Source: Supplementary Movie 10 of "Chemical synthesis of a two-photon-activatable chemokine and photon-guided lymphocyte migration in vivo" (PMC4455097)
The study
The authors chemically synthesise a light-activatable form of the human chemokine CCL5 (hCCL5), whose activity is blocked by two caging groups that 720-nm two-photon light can remove, and use it to study how T cells respond to chemokine in culture and in living mice.

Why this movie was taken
It is a test in living tissue. GFP-expressing mouse CD8+ T cells (green), activated in culture, were injected into the ear skin of albino B6 mice and imaged in the dermis with a 920-nm two-photon laser. Left panel ("Caged-hCCL5"): cells injected with hCCL5. Right panel ("Control"): PBS instead of hCCL5. A second laser at 720 nm scans the area marked by the red circle ("uncage region"), in sync with imaging; the movie covers periods before and after this begins (the paper analyses 10 min before). The circle is absent in the first frame and present in the last. Printed clock 00:00 to 59:25 (read as min:s), about 15 s per frame. Scale bar 50 µm.

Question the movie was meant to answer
How do the T cells in each panel move and where are they located, before and during 720-nm illumination of the circle?

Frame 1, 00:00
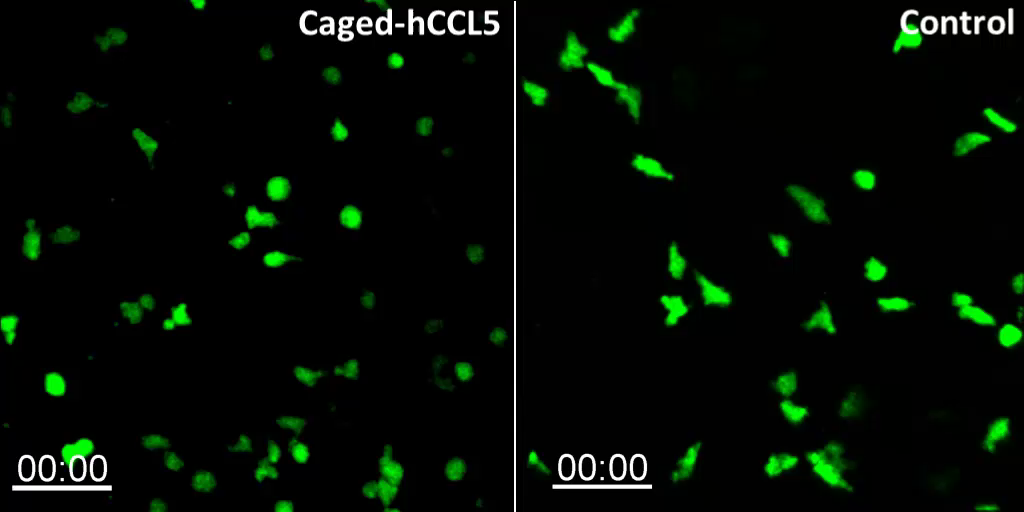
Activated CD8+ T cells crawl through the dermis, a collagen-rich tissue, by pushing out an actin-driven front and contracting a myosin-rich rear, mostly without an obvious direction. From other work, Gi signalling supports this motility, yet gradients that steer T cells in tissue have rarely been shown directly (PMC5063845). CCL5 binds receptors such as CCR5 on effector T cells and could bias actin assembly toward the side meeting more chemokine. Here the injected hCCL5 should be largely silent until 720-nm light removes its cages. Uncaging in one small region would make a local source, and diffusion plus binding to matrix sugars would probably shape the gradient around it. The PBS panel receives the same light without chemokine, so it tests whether illumination or heating alone alters the cells.

No uncaging circle is present yet, so this is the baseline. The GFP-filled T cells lie scattered in both panels, with loose groups but no shared focus. Many cells beside caged chemokine are compact and rounded, though some are polarised, including one with a thin trailing process that resembles a uropod. Control cells are more often elongated, suggesting active crawling. That difference precedes the 720-nm light, so it may reflect the injection site, cell health or residual chemokine activity. One frame cannot show speed or direction.

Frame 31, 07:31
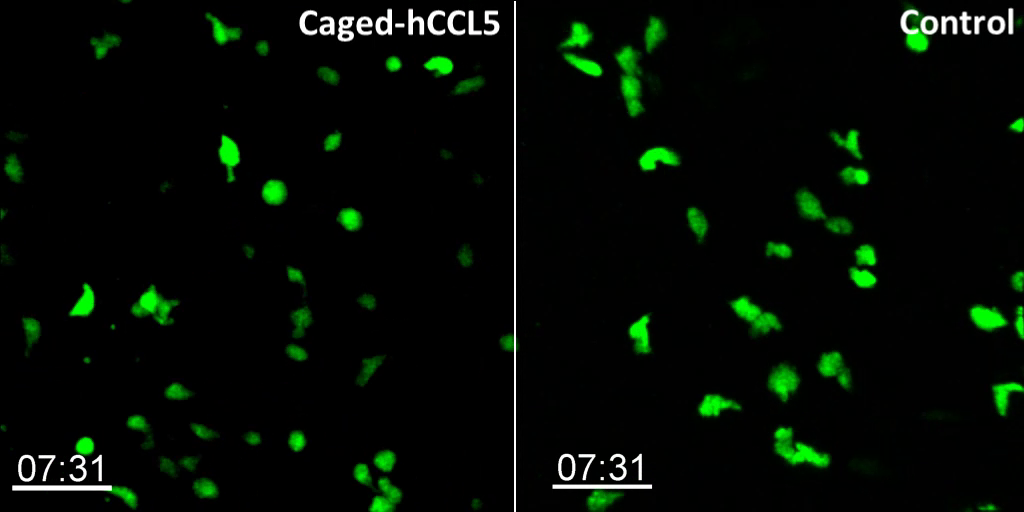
The activated T cells are crawling through the dermis before any uncaging, and I see no shared destination in either panel. Beside caged chemokine, two polarised cells leave the same central group: one heads up the field about 35 µm, trailing a thin rear, while the other moves off sideways and covers roughly 45 µm by about six minutes, near 7 µm/min. Two compact, round neighbours barely shift, so this population mixes migrating cells with arrested ones, probably weakly adherent, resting or unhealthy.

Control cells also crawl, bending and re-polarising as they go. One leaves the lower cluster, another travels about 30 µm to meet a neighbour, and two others pair and stay close. Several elongated cells mostly change shape in place, so my earlier link between elongation and active crawling was too simple.

Motility without a light-made source fits intrinsic actomyosin crawling, perhaps steered by collagen, though endogenous cues cannot be excluded. Uncaged CCL5 would therefore have to redirect existing movement rather than start it.

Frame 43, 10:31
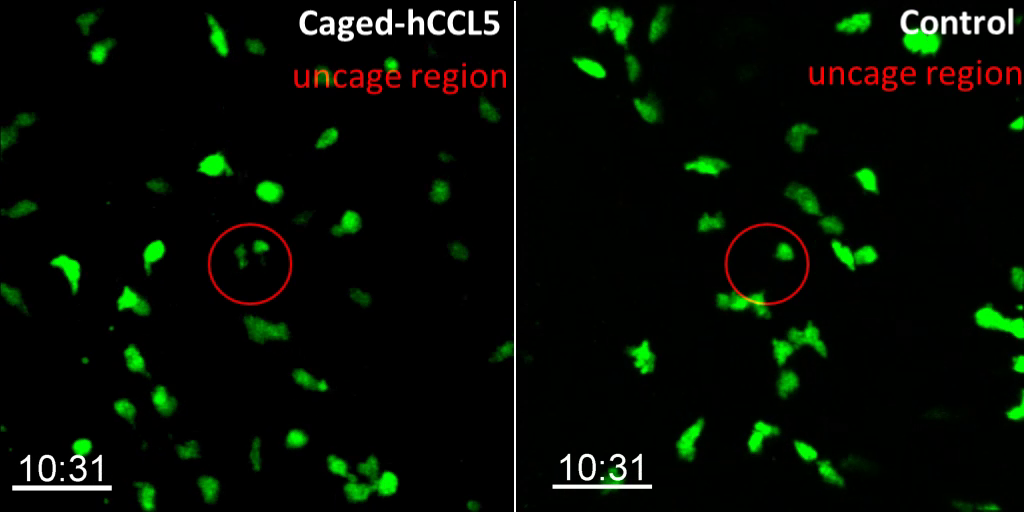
The 720-nm scan began at about 10:01, so the T cells have had at most about 45 seconds of it and nearly all the movement in this interval is still spontaneous crawling. Beside caged chemokine, a bright cell left its group and travelled about 25 µm, mostly before the light. Two faint cells already lie inside the target, and another faint one is surfacing outside its rim. In controls, one cell crept about 25 µm at a similar pace, again mostly beforehand, while one cell already sits inside the region and a lobed pair has reached its rim. None of these positions can be credited to uncaging.

Two long-arrested round cells near the caged-chemokine target lose their round outline. One bulges toward the source, which may be early polarisation: from other work, chemokine raises F-actin in T cells within about 10 seconds (PMC3912156). Spontaneous shape change, or a dimmer neighbour moving beside it, would look the same. The other merely widens, as it would if a second cell were rising beside it, so it is weak evidence for polarisation.

Control cells under the same light neither scatter nor round up. A directed response would need sustained convergence, not yet visible.

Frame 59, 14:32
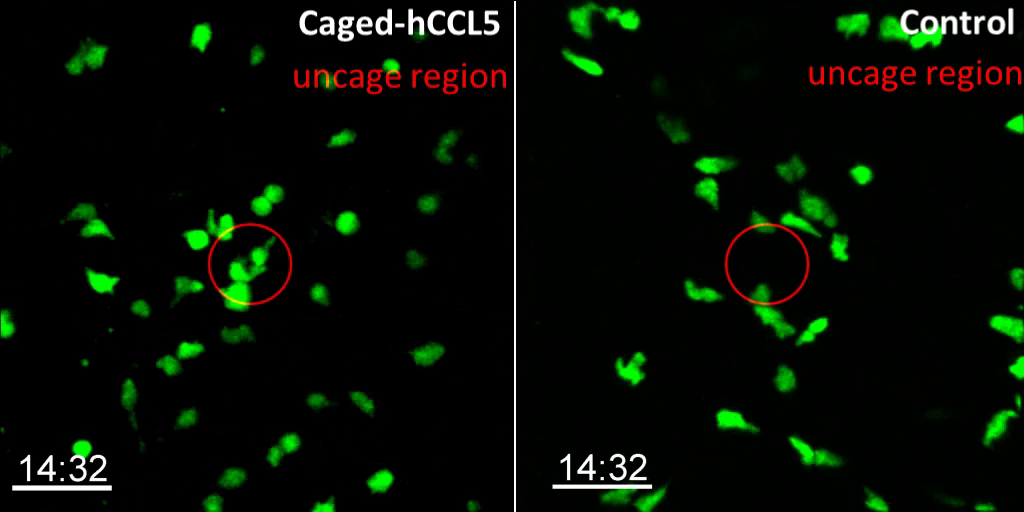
The activated T cells beside caged chemokine are now converging on the illuminated patch, the first movement here that looks like chemotaxis. A bright cell above the region stretches, then advances about 30 µm, keeping a thin uropod-like rear behind it. A second cell comes in from the side, its tail also pointing away, while others enter from below and from the opposite flank by about 13:30. Four or five cells now crowd in or on the rim, where there had been two faint ones, so cells cover about a third of the patch instead of less than a tenth.

These recruits move at roughly 6–9 µm/min, within the range seen at baseline, so uncaged CCL5 is probably steering the actin front more than accelerating crawling.

The response is uneven. One cell farther out moves away and briefly touches a neighbour, and a nearby cell that had bulged rounds up and stays put, so that bulge was not commitment. Limited gradient reach, receptor levels or adhesion could explain this.

Control T cells keep crawling. The cell inside leaves for the rim while another noses in over the opposite rim, so cells pass through without accumulating, which argues against attraction by light or heating alone.

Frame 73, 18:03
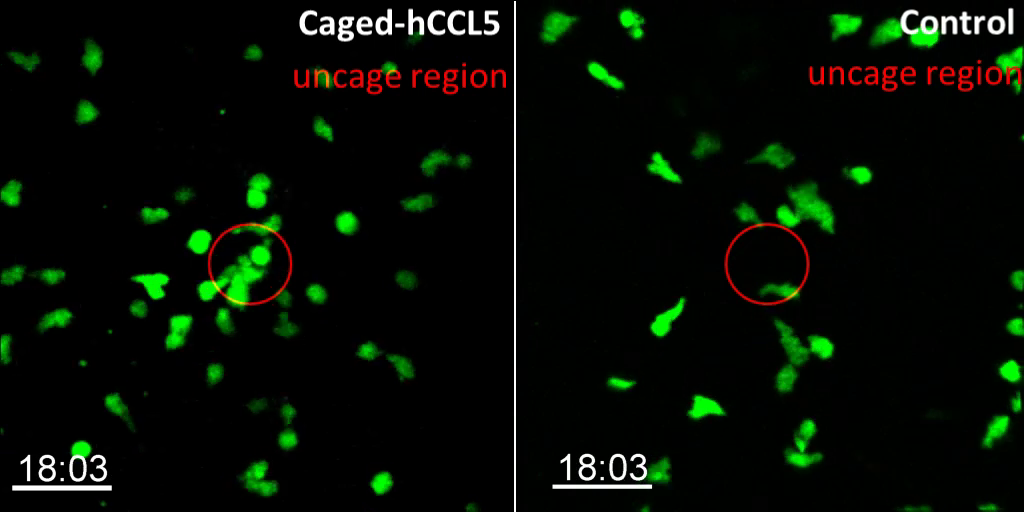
The illuminated patch is now holding T cells as well as recruiting them, as expected if uncaged CCL5 makes a persistent local source. A faint cell that sat left of the region crawls about 20 µm and joins the cluster by 17:33. A bright cell behind it advances about 25 µm the same way, near 7 µm/min, so recruitment still shows no obvious speed gain. Inside, one cell barely moves while its long tail retracts and it rounds up. Near the peak a shallow gradient gives little direction, and strong receptor engagement may favour adhesion or desensitisation; these frames cannot separate those.

Retention is leaky: a bright cell emerges from the cluster and slips just outside the rim, so crowding grows only modestly. Farther out, one cell crawls about 30 µm away, and the rounded neighbour bulges again without leaving.

Control T cells continue to migrate, but the interior stays empty apart from one cell stretched along the rim, strengthening the case for chemokine over light.

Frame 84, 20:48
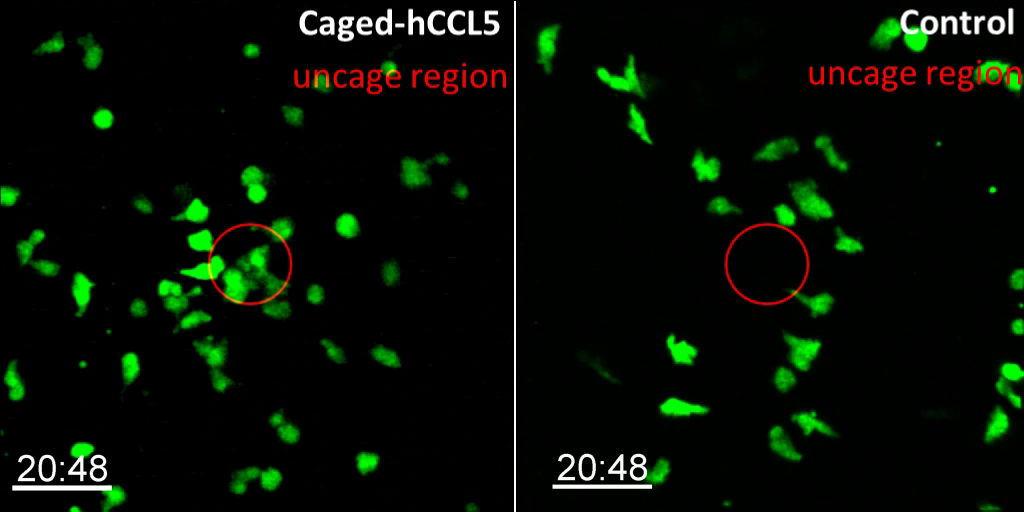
The T cells are now recruited mainly along one flank of the uncaging patch, while others keep leaving. The bright cell noted earlier stretches out, trails a narrow uropod-like rear and travels about 25 µm until its front crosses the rim, at roughly 9 µm/min. Another advances about 20 µm and stops short, its tail pointing away from the source. The round neighbour finally forms a wedge-like front facing the patch but hardly moves, so sensing direction and gaining traction may be separate steps.

The bright cell that had slipped outside reverses polarity fully: it crawls off with a thin process still stretched back toward the patch. A fainter cell below also retreats about 15 µm. Receptor desensitisation or intrinsic turning could explain these exits. Inside, the cluster loosens and rearranges but persists. On the opposite flank, a round cell stays inert, so response still varies with position or cell state.

In the control, the stretched cell leaves the rim and the interior is empty, although neighbours keep crawling, one about 25 µm away from the region.

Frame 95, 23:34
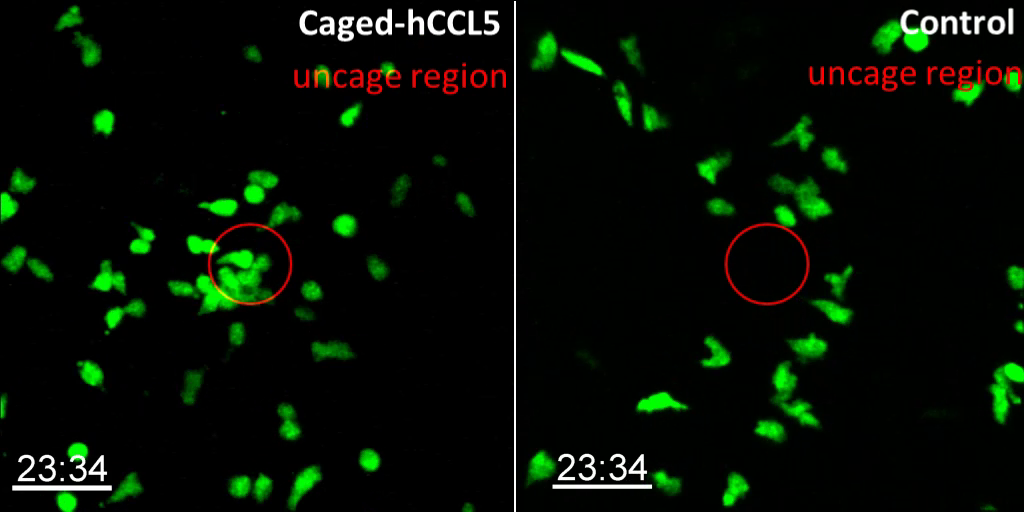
The uncaging patch keeps drawing in and holding T cells, and its loosened cluster tightens again, mainly on the flank that has supplied most recruits. The bright cell that had crossed the rim moves about 15 µm inward by 22:03, then nearly stops while its pointed rear still faces outward. It therefore stays polarised without advancing, perhaps because the gradient is flat there, adhesion is stronger or neighbours block it. A second cell stretches toward the patch and joins at the lower rim.

The wedge-shaped neighbour now has a lobe reaching the rim while its body stays put. This could be a front squeezing through matrix, although an overlapping cell is possible.

Responses still diverge: two cells below the patch separate, one approaching and the other retreating about 15 µm, while a bright cell from the nearby group appears to leave. Local gradient shape or receptor state could explain this.

Control cells keep crawling and reshaping, but none enters the illuminated area.

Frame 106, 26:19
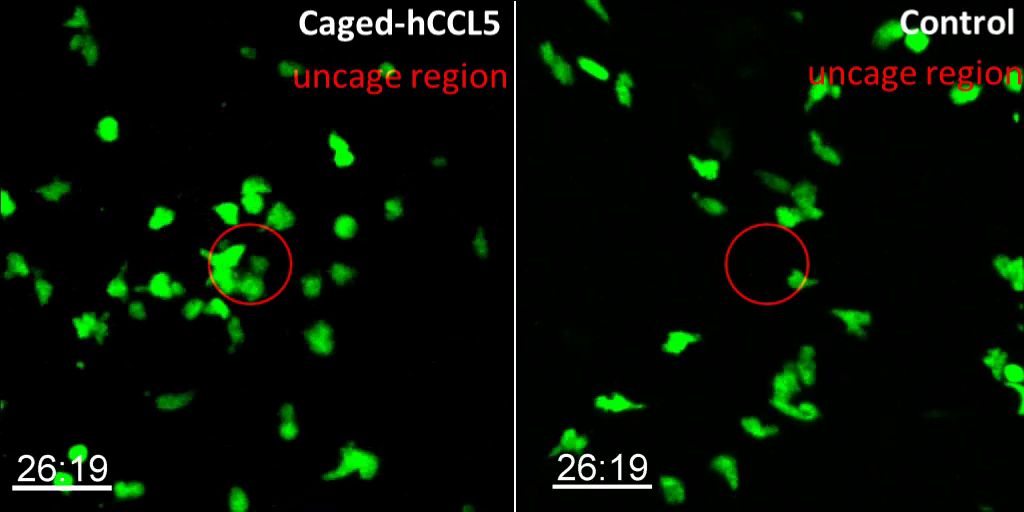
The uncaging patch now attracts T cells from several sides, although turnover keeps its crowding from growing clearly. The neighbour whose lobe had reached the rim withdraws it and rounds up, then re-extends by 25:04 and crosses inside, its narrow rear still outside. It seems to have made a failed first protrusion and then a second that gained traction, favouring a real front over an overlapping cell.

On the previously quiet flank, a faint cell crawls about 18 µm inward, and a bright cell higher up closes a similar distance. Another enters the focal plane and advances, so recruitment probably also comes from depth. A nearby round cell stays arrested, while one cell moves about 20 µm past the patch with its tail extended. Along the lower rim, cells leave the cluster but linger just outside.

One control cell also enters its illuminated area, crawling about 20 µm at ordinary speed while its neighbour moves away. Chance crawling can therefore produce single entries; repeated convergence and persistent clustering better distinguish a CCL5 response.

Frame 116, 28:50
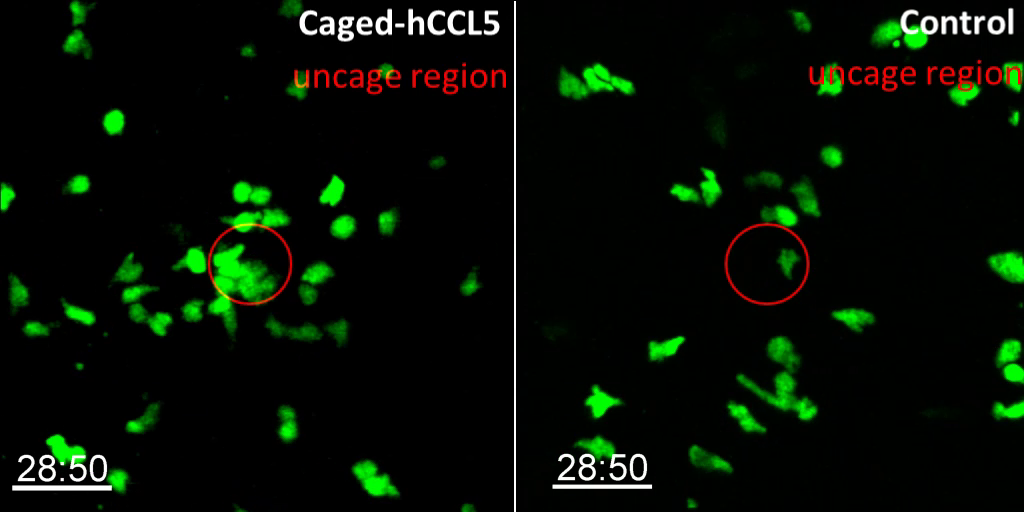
The uncaging patch now holds a denser T-cell cluster than at 26:19. A bright cell on the flank that supplies most recruits covers about 20 µm by 28:05, its tail pointing away from the source, then stalls just outside the rim and rounds up. Its 11–13 µm/min exceeds earlier recruits, but one run cannot establish that CCL5 accelerates crawling. Above, a cell that had rounded up re-extends and flattens along the rim, while two round neighbours stay outside. Crowding or adhesion could halt arrivals at this border.

Inside, dim cell signal spreads through the lower half from 27:34, probably from cells rising into focus or shifting under others. Conversely, a bright cell up the same flank fades almost in place, most likely leaving the focal plane, so this slice cannot count all arrivals and departures.

The control entrant creeps about 10 µm inward and stays, yet nobody follows. Three control cells gather far from the light, showing that small groups form without uncaged CCL5.

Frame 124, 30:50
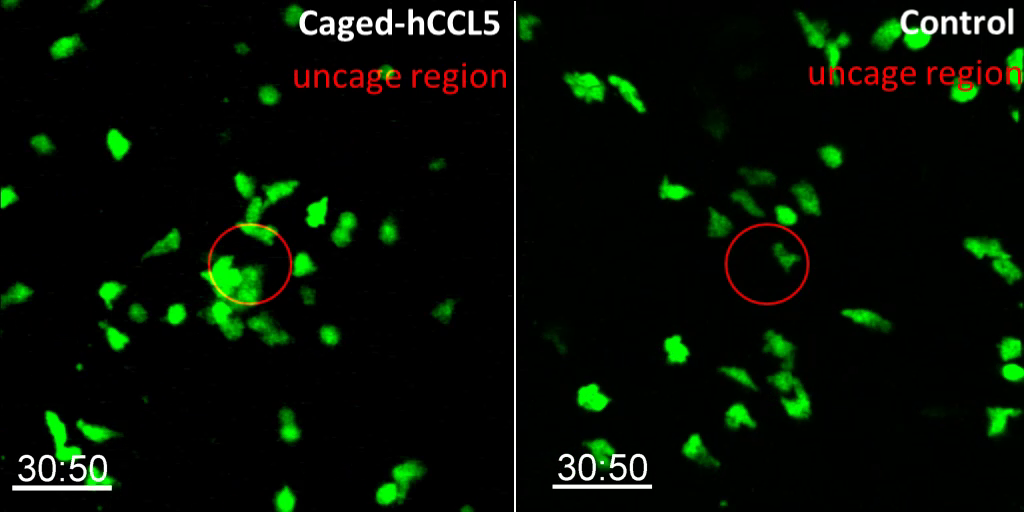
The uncaging patch now pulls waiting T cells over its border, so last interval's halt was a pause rather than a lasting barrier. The bright cell that had rounded up outside re-polarises within about 30 seconds, the finest step this panel resolves, and advances roughly 12 µm into the cluster by 29:35, its rear still pointing outward. The flattened cell above also slips just inside, and its round neighbours elongate, suggesting that some arrested cells keep the machinery to polarise.

Recruits approach from other sides too: a dim cell crawls about 20 µm inward trailing a thin tail, another closes in from below, and one creeps to the opposite rim. Yet a neighbour of the first retreats about 13 µm. The cluster stays packed against the main entry flank, leaving the far half nearly empty; cells probably adhere or lose direction soon after entering.

The control entrant stays put. One neighbour crawls about 18 µm toward its region without entering, so isolated approaches still need no CCL5.

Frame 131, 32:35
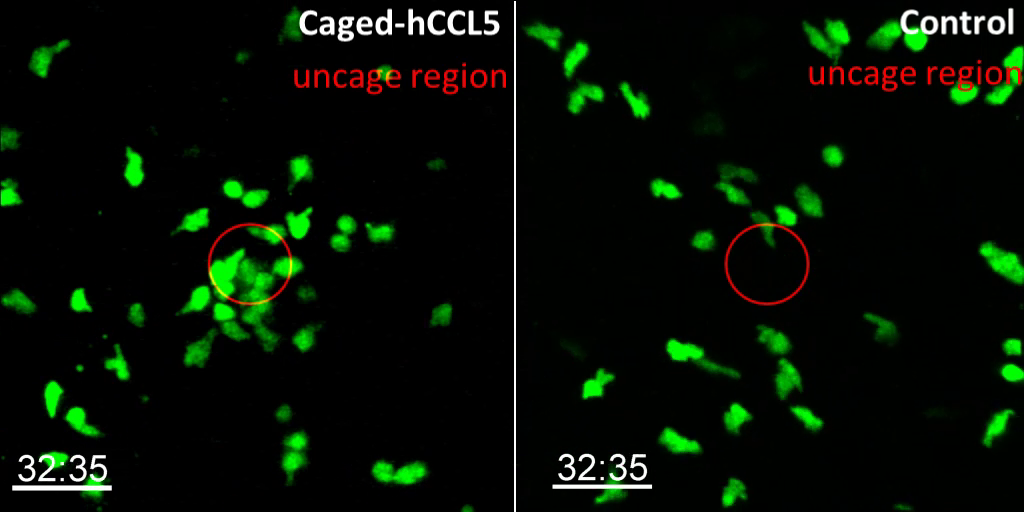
Several T cells are closing on the uncaging patch at once, so local CCL5 still seems to be steering them, but arrival and commitment remain separate. A bright cell some 70 µm beyond the rim advances about 14 µm toward it, while another elongates from below, tail outward, and presses against the cluster at about 8 µm/min. On the opposite flank, the cell waiting at the rim straddles it, and the cluster spreads toward the centre, so the far half is no longer so empty.

Other cells stall or reverse. The two neighbours above, which had elongated, round up outside by 32:05. A dim cell below retreats about 16 µm with its narrow rear toward the patch, and another farther out moves away. Desensitisation, patchy gradients or intrinsic turning could explain this.

The control entrant stretches back out across the rim, nearly emptying its region. Its stay was temporary, and no replacement arrives, strengthening the contrast with CCL5.

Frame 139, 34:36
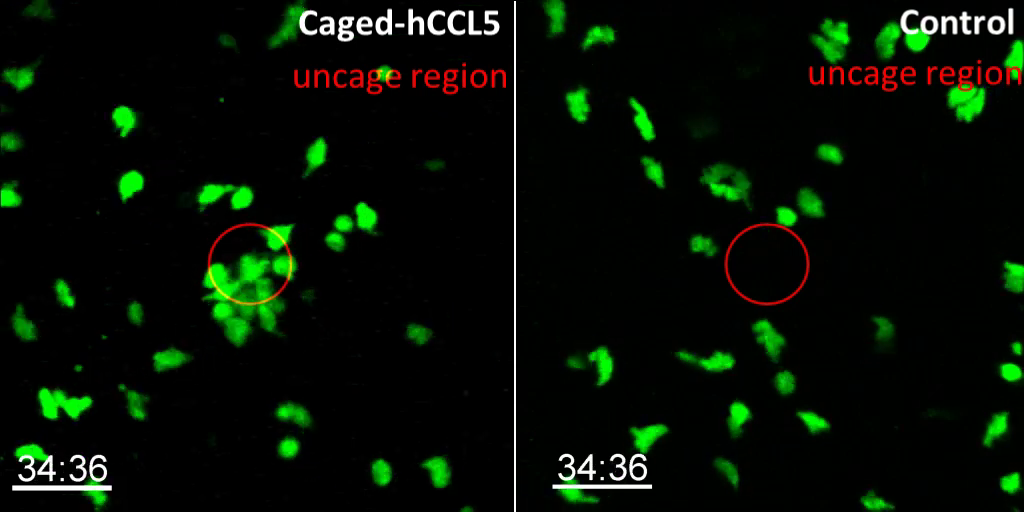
The T cells are packing more tightly around the uncaging patch, still arriving from several sides while others leave, so local CCL5 probably biases a crowd that keeps turning over. A bright cell above slides about 13 µm across the rim with a pointed rear still outside. The one pressing from below wedges into the lower border, and another from the lower opposite flank crawls about 20 µm into the cluster, tail outward, near 10 µm/min.

Within the patch, bright cells part: one stays at the rim while signal shifts toward the middle. The cluster nevertheless straddles the lower border, perhaps because arrivals block one another or receptor-bearing cells take up CCL5 and flatten its gradient.

The dim cell below keeps retreating, another farther out crawls about 20 µm away, and one above departs late. Its neighbour fades, probably changing depth.

The control entrant withdraws completely and joins a neighbour. Its region is empty again, though cells nearby keep reshaping, so light alone retains nobody here.

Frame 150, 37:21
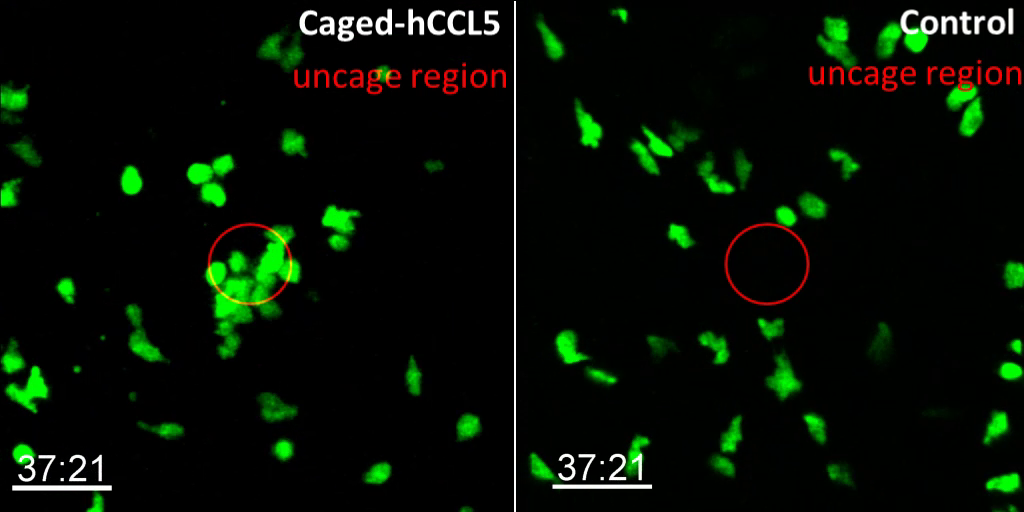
The T cells now reorganise around the uncaging patch, drawing in from its edge more than arriving from afar. Cells cover about two-thirds of the patch, slightly more than at 34:36, while the zone just outside thins, so nearby cells have packed inward. The bright cell that crossed the upper rim works roughly 10 µm inward and merges with others in a dense band on the flank opposite the earlier main entry side; the cluster's weight has shifted across the patch. Cells crowding below also draw toward the border, leaving a ragged tail of dimmer cells; so contact or crowding slows entry without blocking it. At the earlier entry rim a rounded cell barely moves, consistent with adhesion or a locally flat gradient.

Farther out, steering looks weak. The paired cells above round up, are joined by a third coming into focus, and drift about 10 µm away. Another backs off about 14 µm, stalls, then touches a dim neighbour, while several crawl 18–28 µm mostly sideways. Limited gradient reach or desensitisation could explain this.

Control cells meet, separate and reshape, but their region stays empty; two neighbours linger near its rim without entering.

